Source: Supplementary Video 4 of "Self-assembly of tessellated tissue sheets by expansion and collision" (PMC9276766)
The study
The authors pattern millimetre-scale monolayers of MDCK-2 (wild-type canine kidney epithelial) cells with silicone stencils on collagen-coated dishes, remove the stencils, and film neighbouring tissues by live imaging to study how tissues of different shape and size interact.

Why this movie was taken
To compare experiments with a computer model. Four separate pairs, all the same cell type, are shown side by side; from left: two rectangles, two equal circles, a large and a small circle, a circle and a rectangle (the circles look oval in these frames). Green and magenta are segmented membrane-dye signals marking which starting tissue each area came from; they are not reporters of activity. Yellow and cyan lines are model outlines for the green and magenta tissues, respectively; white lines are also model output. The model starts from the experimental shapes, moves edges outward at 29.5 µm/h and pins them on contact. Imaged with a 4x objective every 20 min; printed clock 0 to 3600 min. Scale bar 1000 µm.

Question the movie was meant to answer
How do the shapes of paired tissues and any boundary between them change over time, and how closely does the model follow them?

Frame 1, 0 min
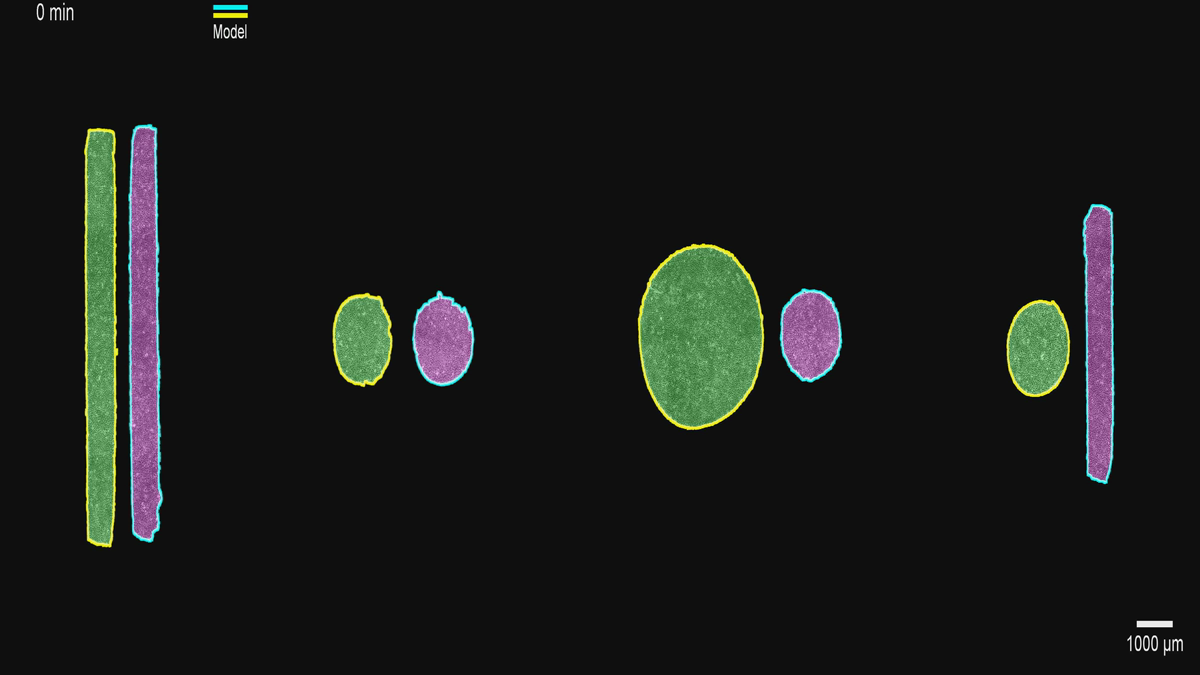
Each patch is a confluent sheet of MDCK-2 kidney epithelial cells. In such sheets, E-cadherin junctions linked to actin hold neighbours together, while integrins grip the collagen beneath. Lifting the stencil gives border cells a free edge. From other work, these cells extend lamellipodia and crawl outward, pulling followers through their junctions, while division supplies cells to the growing sheet. When two like sheets meet, contact inhibition of locomotion typically halts both fronts, and crowding behind them can then push on the new boundary.

The experiment asks whether tissue shape and size alone set where that boundary forms and whether it stays put. The membrane dyes record only tissue of origin, so both partners should be equally motile. The model tests a minimal rule: every free edge advances at the same speed and stops for good on contact.

At 0 min no pair has touched. Cell-free gaps of roughly 400–600 µm separate the partners, so at the model's speed the nearest edges should meet within about 7–10 h. The tissues still hold their stencilled shapes, with small edge irregularities probably left by patterning. The outlines match them because the model starts from these shapes, so this agreement is not yet a test.

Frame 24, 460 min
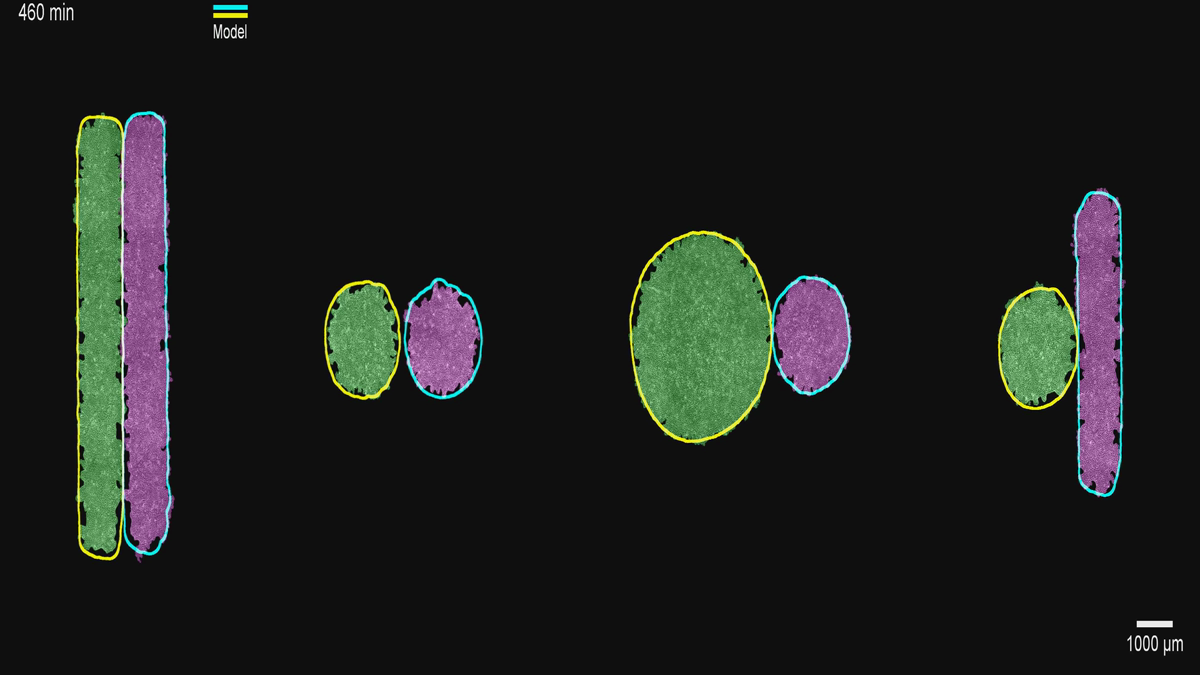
The border cells have switched from holding the stencilled shape to crawling outward, and every sheet has spread over bare collagen. Their fronts advance unevenly: from about 160–240 min the smooth edges break into short protrusions separated by notches, some protrusions overshooting the model. This is probably local fingering, with some border cells pulling followers ahead while neighbours lag, although segmentation could also miss thin, dim cells.

The paired rectangles now touch at many points, leaving cell-free pockets between them, so their boundary forms patch by patch. The model has already joined its edges into one line. The circle and its rectangle, and the unequal circles, are at or near first contact; the equal circles, which started farthest apart, remain separate.

The model's 226 µm advance suits the large circle well but outruns much of the equal-circle edges. A slow start, which a constant-speed rule lacks, may contribute. Size alone is a poor explanation, because the small circle beside the large one tracks its outline closely.

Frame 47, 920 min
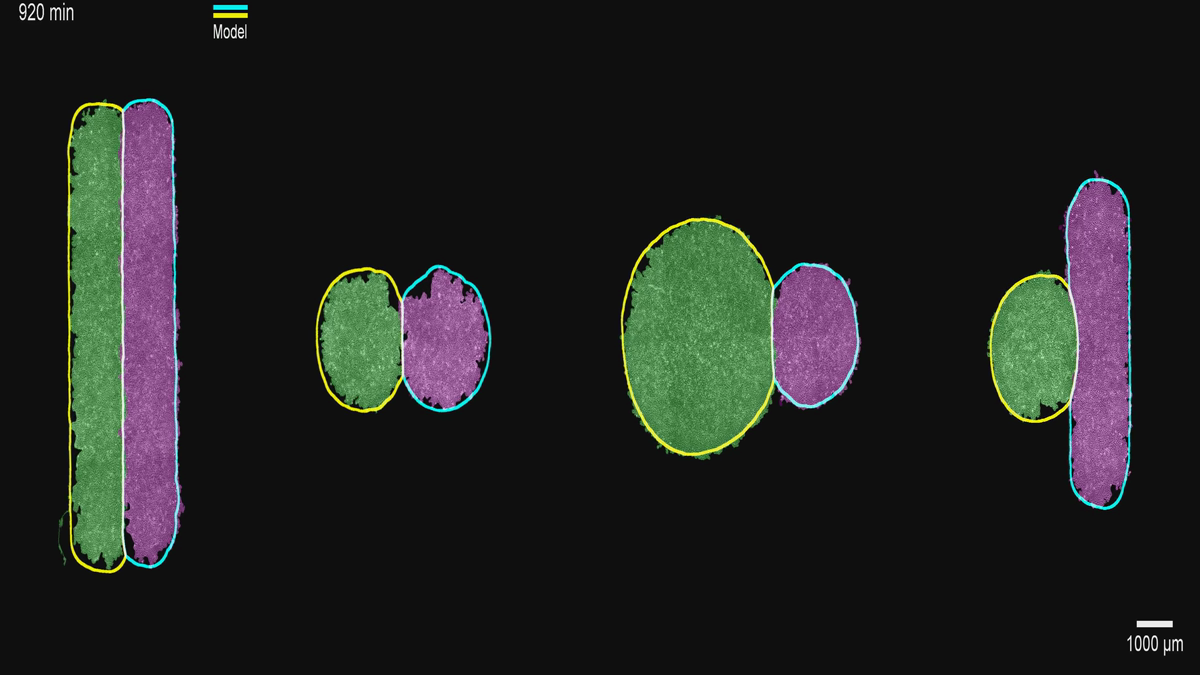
The tissues are turning scattered first contacts into continuous boundaries while their free borders keep crawling outward. Between the rectangles, most of the cell-free pockets close by about 620-680 min, as cells from both sides fill the remaining collagen. The equal circles touch last, at about 640 min, where a lobe of each reaches across; cell-free pockets still interrupt their boundary at 920 min. In the unequal circles and the circle-rectangle pair, contact spreads outward from the first meeting point as neighbouring edges arrive, although a notch persists beside the rectangle.

That sequence shapes the boundaries. The rectangle's front halts where it meets the circle but keeps advancing on either side, so the boundary bows into the rectangle. No boundary visibly drifts yet, consistent with contact inhibition and the model's pinning rule. New junctions are plausible but unmarked.

The equal circles' average lag hardly grows, from about 50 to 60 µm, and most of it arose in the first 240 min. That supports a slow start: freely spreading MDCK sheets take about 8 h to reach full edge speed [PMC7498264]. The left rectangle's outer edge now lags by about 90 µm while its same-shaped partner tracks the model, so a slow start is not the whole story.

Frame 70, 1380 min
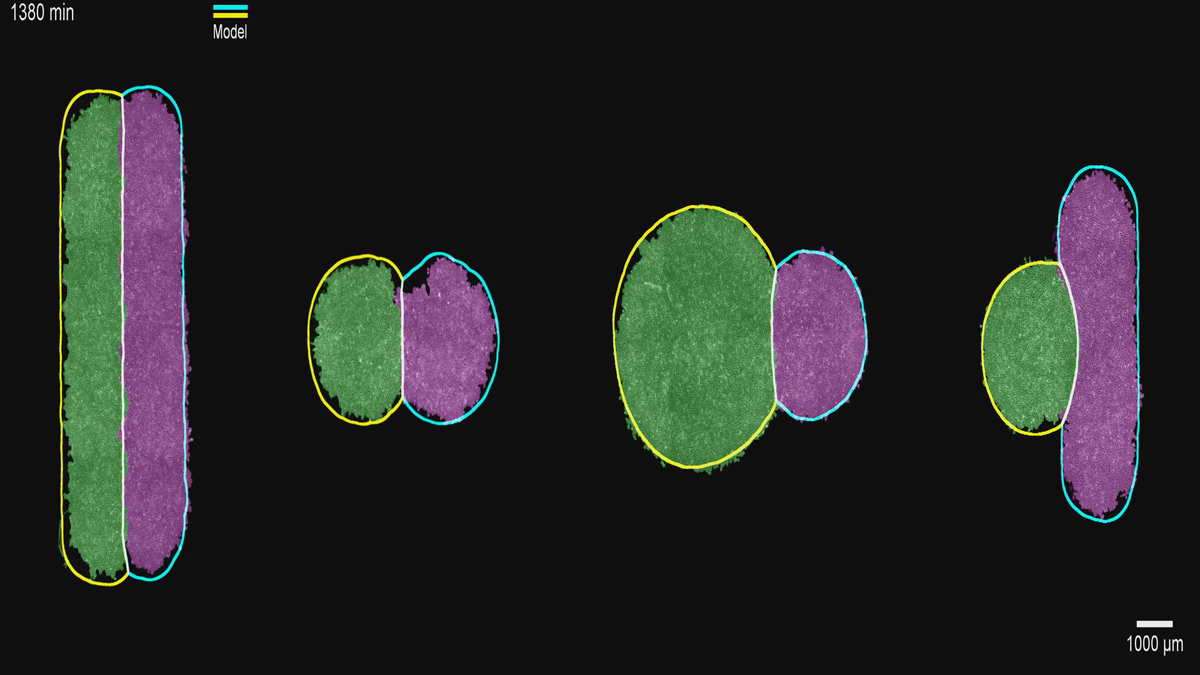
The sheets now divide their behaviour: cells on free margins keep crawling, while most joined margins stay put. Boundaries lengthen at their ends as newly arriving edges zip together, most clearly between the unequal circles and along the rectangle beside its circle. The exception is the middle of the circle-rectangle boundary, which from about 1100 min starts moving into the rectangle and has shifted by about 50 µm. The other three boundaries show no net shift. The circle is about twice as wide as the rectangle, so it may press harder across the contact.

Lagging cells also fill in the margins. The notch beside the rectangle shrinks to a remnant, and in the right equal circle cells partly close a deep bay, spilling slightly past the modelled line where the left circle had not arrived. Ownership there goes to whoever gets there first.

The equal circles advance about as far as the model and keep a steady gap, again fitting a delayed start. The left rectangle's outer side falls slightly further behind. Rectangle ends now clearly trail, covering only about 125-210 µm against the model's 226. Slower advance at tightly curved edges is known in MDCK sheets [PMC7498264] and may explain this.

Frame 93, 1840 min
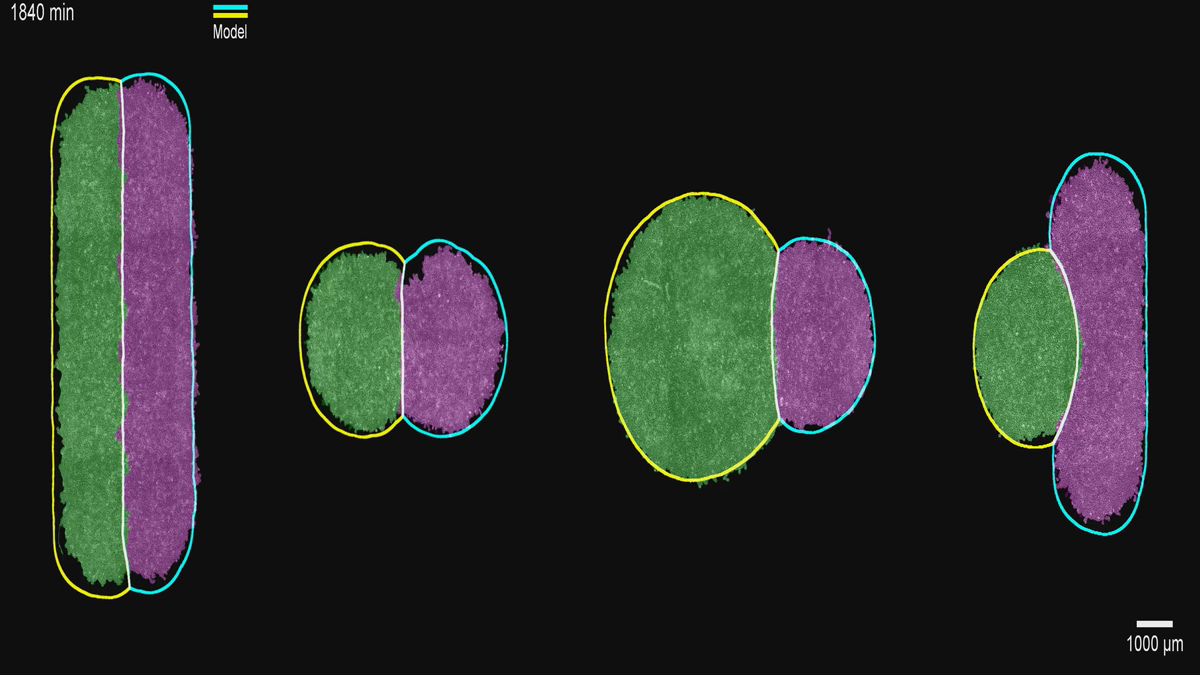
The sheets keep growing almost wholly through their free margins, while the joined cells have nowhere to crawl. One joined margin is nevertheless being displaced: the circle pushes its boundary with the rectangle about 60 µm further, at roughly 8 µm/h, and a sliver of circle tissue now stands past the pinned line. The large circle begins a similar but smaller shift, about 30 µm into the small circle from about 1600 min. The matched pairs show local wobble but almost no net shift, so the movement in the circle-rectangle pair is well beyond segmentation error. In each mixed pair the wider tissue gains, as in the authors' companion rectangles, where a 1 mm-wide tissue displaces a 0.5 mm one. Greater crowding behind the wider front is a plausible cause, but density is not counted here.

Lagging edges still fill concave sites. The right equal circle's bay shrinks but stays open, and the remnant notch beside the rectangle nearly disappears.

Most free edges now advance only about 200 µm while the model moves another 226 µm. The large circle gives up part of its lead, and the far-right rectangle's ends and the lower edge of its circle fall further behind. The small circle trails slightly in places despite a new finger on its upper edge. A delayed start cannot explain gaps that widen this late; locally slower migration probably contributes.

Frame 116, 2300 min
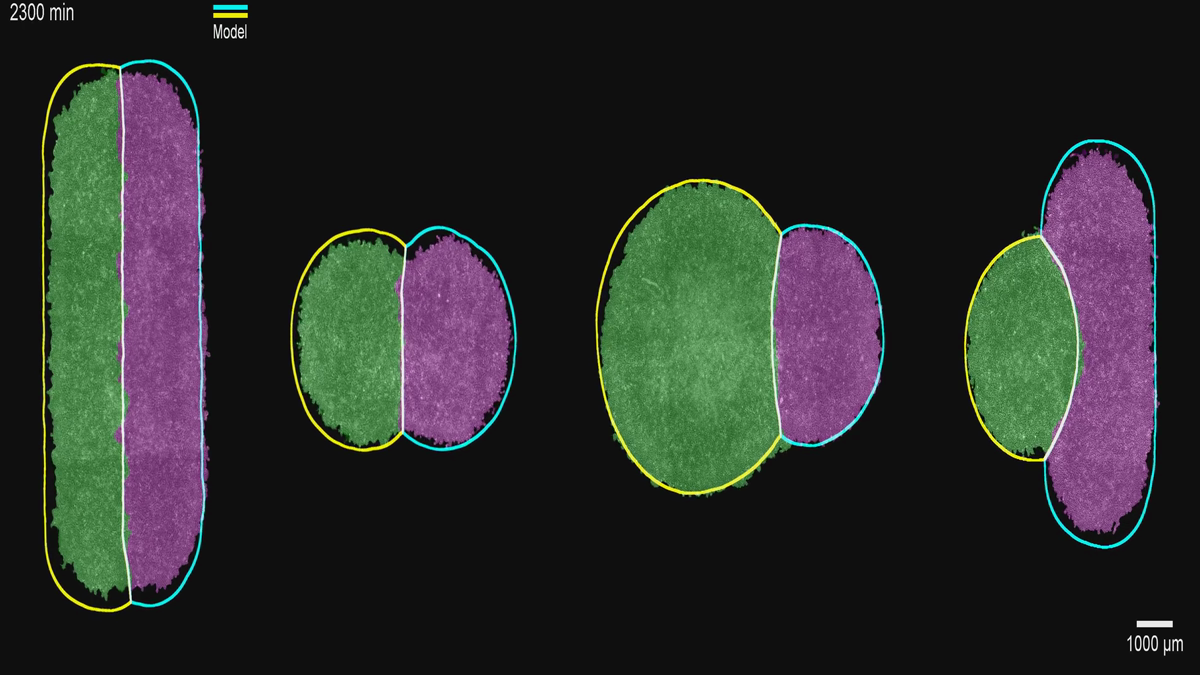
The two displaced boundaries keep moving, but more slowly. The circle shifts its boundary about 25 µm further into the rectangle, a third of the earlier rate, for a total near 140 µm. Large-circle tissue gains another 15 µm or so on the small circle, for a total near 45 µm. The equal circles and rectangles show no comparable one-way shift along their boundaries. Slowing fits a push that fades as the two sides even out. In the authors' companion experiments, blebbistatin, which inhibits myosin II, reduces such displacement, so cell contractility probably takes part. Density and force are not measured here.

Large-circle cells also advance past the model at the lower corner, taking free collagen just below the small circle. The model's outlines cannot capture this local competition.

In the right equal circle, cells close the bay by roughly 2140 min as its sides converge, and the small circle's finger is absorbed by about 2000 min as neighbours catch up. Both smooth the margin. Free edges still crawl, but the far-right rectangle's ends stay well behind, so slower local advance remains likely.

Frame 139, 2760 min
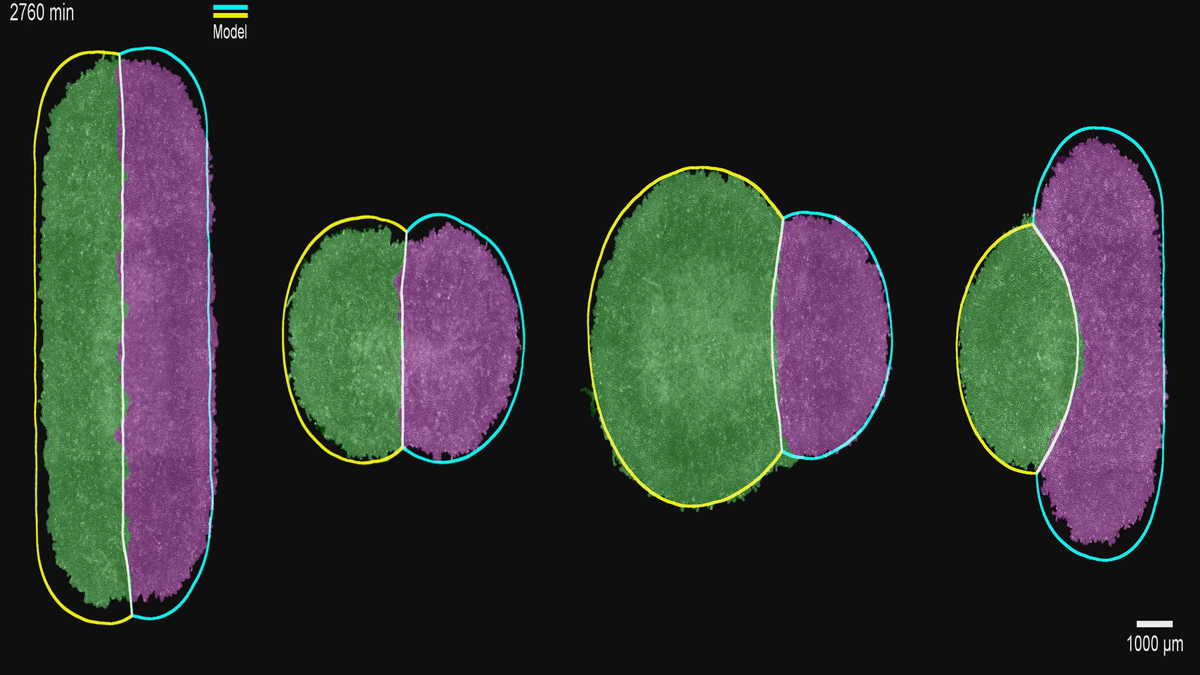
The free margins remain the main outlet for growth, with border cells still crawling at close to their earlier pace after about two days. The equal circles and the left rectangle advance roughly in parallel with the model, keeping a near-constant gap. That fits an early deficit better than progressive slowing, so speed has not visibly run down as the sheets enlarge.

The joined margins have almost stopped. The circle-rectangle boundary gains under 10 µm, and the line between the unequal circles barely moves, so the earlier displacement is kept rather than reversed. Forces on the two sides probably now nearly balance. Contacts instead lengthen at their ends, where the large circle keeps its corner below the small circle.

The cell layer becomes brighter in the middle of several tissues, beside their boundaries. The tint marks origin only, so this is a change in the underlying phase-contrast texture, probably from smaller, more tightly packed cells, as companion close-ups show in tissue interiors.

Outward motion stays uneven. The paired right-hand rectangle overshoots along its long side but trails at its ends, while the large circle trails at its upper left and overshoots below.

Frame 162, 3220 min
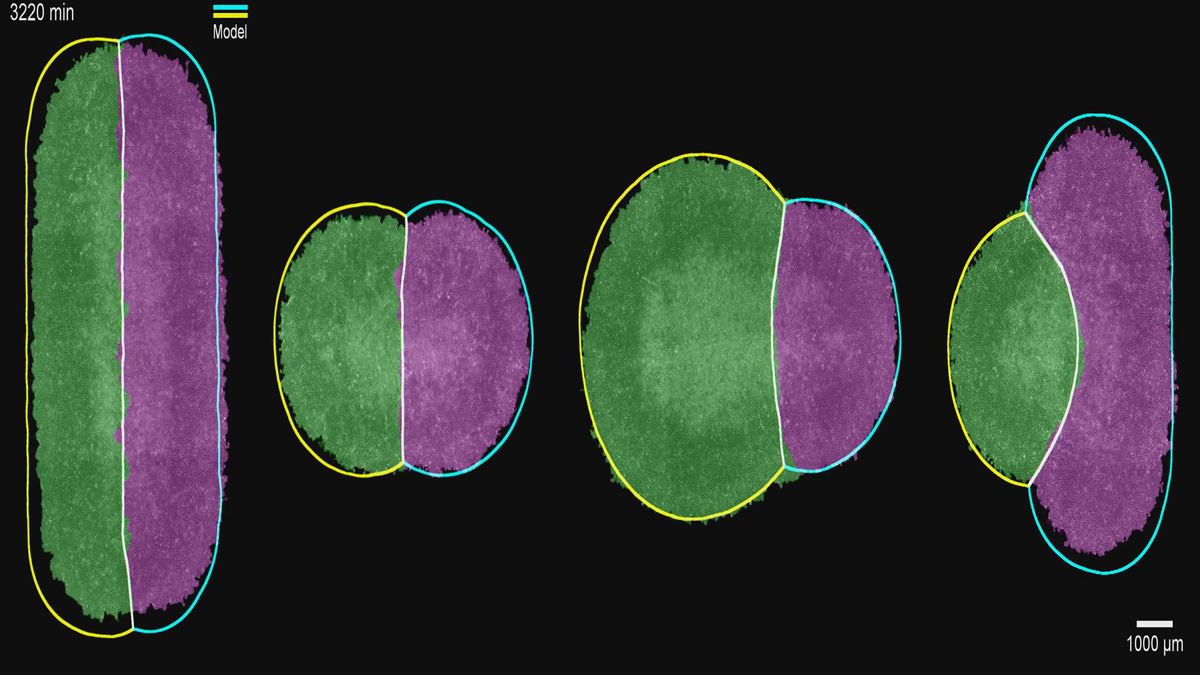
The sheets keep converting growth into outward crawling at their free margins, while the joined cells hold their boundaries still. Large-circle tissue past the pinned line and the bulge into the rectangle persist without measurable growth. The displacement was therefore a lasting adjustment completed within about a day of its start, and any remaining push is now balanced.

Competition continues at the boundary ends, where large-circle cells still claim collagen below the small circle as the corner moves outward. Between the equal circles, cells progressively fill the upper notch beside the boundary, and a small bay in the right circle's lower edge narrows to a slit by about 3000 min and then closes.

Interiors go on separating from rims. The large circle's centre keeps its brightness while its spreading rim darkens, and the equal circles and the circle facing the rectangle brighten near their contacts. This brightness comes from phase contrast, since the dye is shown only as a flat tint, so dye dilution cannot explain it. Tighter packing inside and flatter cells at the rim are the likely reading; MDCK sheets that start large are known to develop a very dense core [PMC7498264]. Uneven illumination could add to the pattern.

The paired right-hand rectangle's overshoot grows from about 150 to 200 µm, while the far-right rectangle's ends still lag.

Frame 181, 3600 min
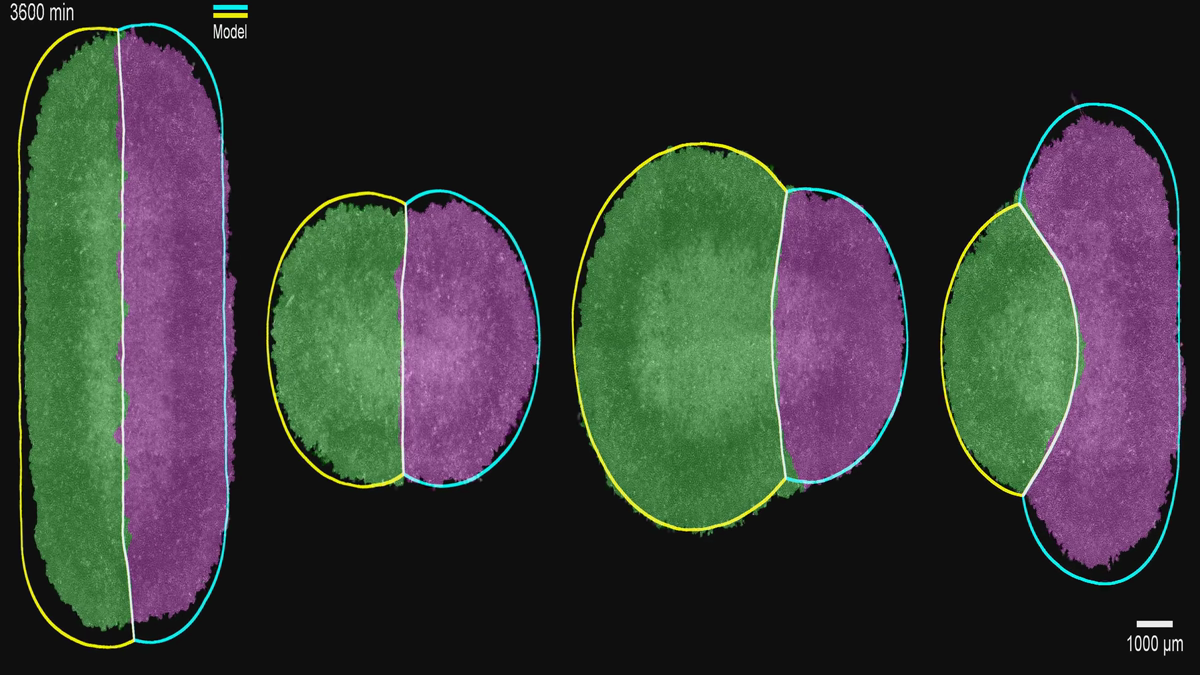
The system ends much as it has run for two days: free margins still crawl about as fast as the model (roughly 190 µm here), while joined margins stay locked. The large circle's intrusion and the bulge into the rectangle show no further movement, which favours a finished post-contact adjustment over continuing drift.

Competition at the boundary ends shifts slightly. Small-circle cells reach or pass the modelled line at the lower corner, so the large circle's wedge there stops gaining on the model. At the upper end of the other mixed pair, circle cells edge a little farther along the rectangle.

The cell layer brightens in the small circle beside the boundary, and bright zones elsewhere also lie toward contacts. As this is phase texture under a flat tint, cells are probably packing there because only the opposite side can spread, though they are not counted.

Advance-and-pin thus predicts roughly where boundaries settle and most of the final shape. It misses the lagging rectangle ends, the uneven outer sides of the paired rectangles (left about 155 µm behind, right about 225 µm ahead) and the shift of the circle-rectangle boundary, about 150 µm on average.

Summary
Each tissue is a sheet of MDCK-2 cells held together by junctions. Free border cells crawl onto bare collagen, and other work suggests that division and pulling supply cells behind them. They start slowly, and from about 160–240 min the edges roughen as some border cells outrun their neighbours. The rectangles touch by 460 min and close most of the gaps between them by about 620–680 min. The two mixed pairs meet at about 440 min and the equal circles at about 640 min.

Contact then splits each sheet's behaviour. Joined margins nearly stop, as expected from contact inhibition, while free margins keep crawling to 3600 min and lengthen boundaries at their ends. Lagging cells smooth the outline, closing the right equal circle's deep bay by about 2140 min. In both mixed pairs the wider tissue then displaces the boundary: circle into rectangle from about 1100 min, large circle into small from about 1600 min. Both shifts slow and stop by about 2500 min. By 3600 min the cell layer is brighter in phase contrast in the interiors and beside boundaries than at the spreading rims.

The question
The movie answers both parts clearly for these four pairs. Tissues enlarge and become rounder. Matched pairs form nearly straight boundaries that wobble locally with a net shift under about 20 µm. The large circle's boundary is slightly curved, and the circle-rectangle boundary bows strongly into the rectangle as its edge advances around the contact. The model, which matches by construction at 0 min, predicts boundary position to within about 20 µm on average in matched pairs and most of the final shape. It misses the slow start, early roughness, lagging rectangle ends, unequal outer sides of the paired rectangles and the boundary shifts in mixed pairs: about 150 µm for circle into rectangle, well beyond segmentation error, and about 50 µm for large circle into small, closer to it. Only one pair is shown per geometry.

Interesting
1. In both mixed pairs the wider tissue gains ground. The authors' companion movies show the same: a 1 mm rectangle displaces a 0.5 mm one by about 190 µm over a similar period, a matched control does not drift, and blebbistatin reduces displacement in a density mismatch. Yet the smaller drift here is in the larger pair, so width may matter mainly for narrow tissues. Confidence is high for the circle-rectangle shift, moderate for the other and for crowding as the cause. Test with replicate pairs, nuclear counts and traction-force microscopy.

2. The cell layer brightens beside contacts, notably in the small circle and the circle facing the rectangle. The dye is drawn as a flat tint, so this reports phase texture and not dye dilution; in companion close-ups brighter areas hold smaller cells. Cells may pack there because they can spread only on the opposite side. Confidence is moderate, since uneven illumination also contributes. Test with nuclear labels and cell-cycle reporters.

3. The far-right rectangle's ends cover only about 85% of the modelled advance, while its long outer side keeps pace; the paired rectangles' ends reach about 81–94%. The stretched display exaggerates the gap but not this fraction. MDCK edges are known to advance more slowly where their radius of curvature is below about 0.75 mm [PMC7498264]; these ends start near 0.4 mm, whereas the small circles start near 0.8 mm and lag little. Confidence is high for the lag, moderate for curvature as the cause. Test by varying rectangle width and blocking division.

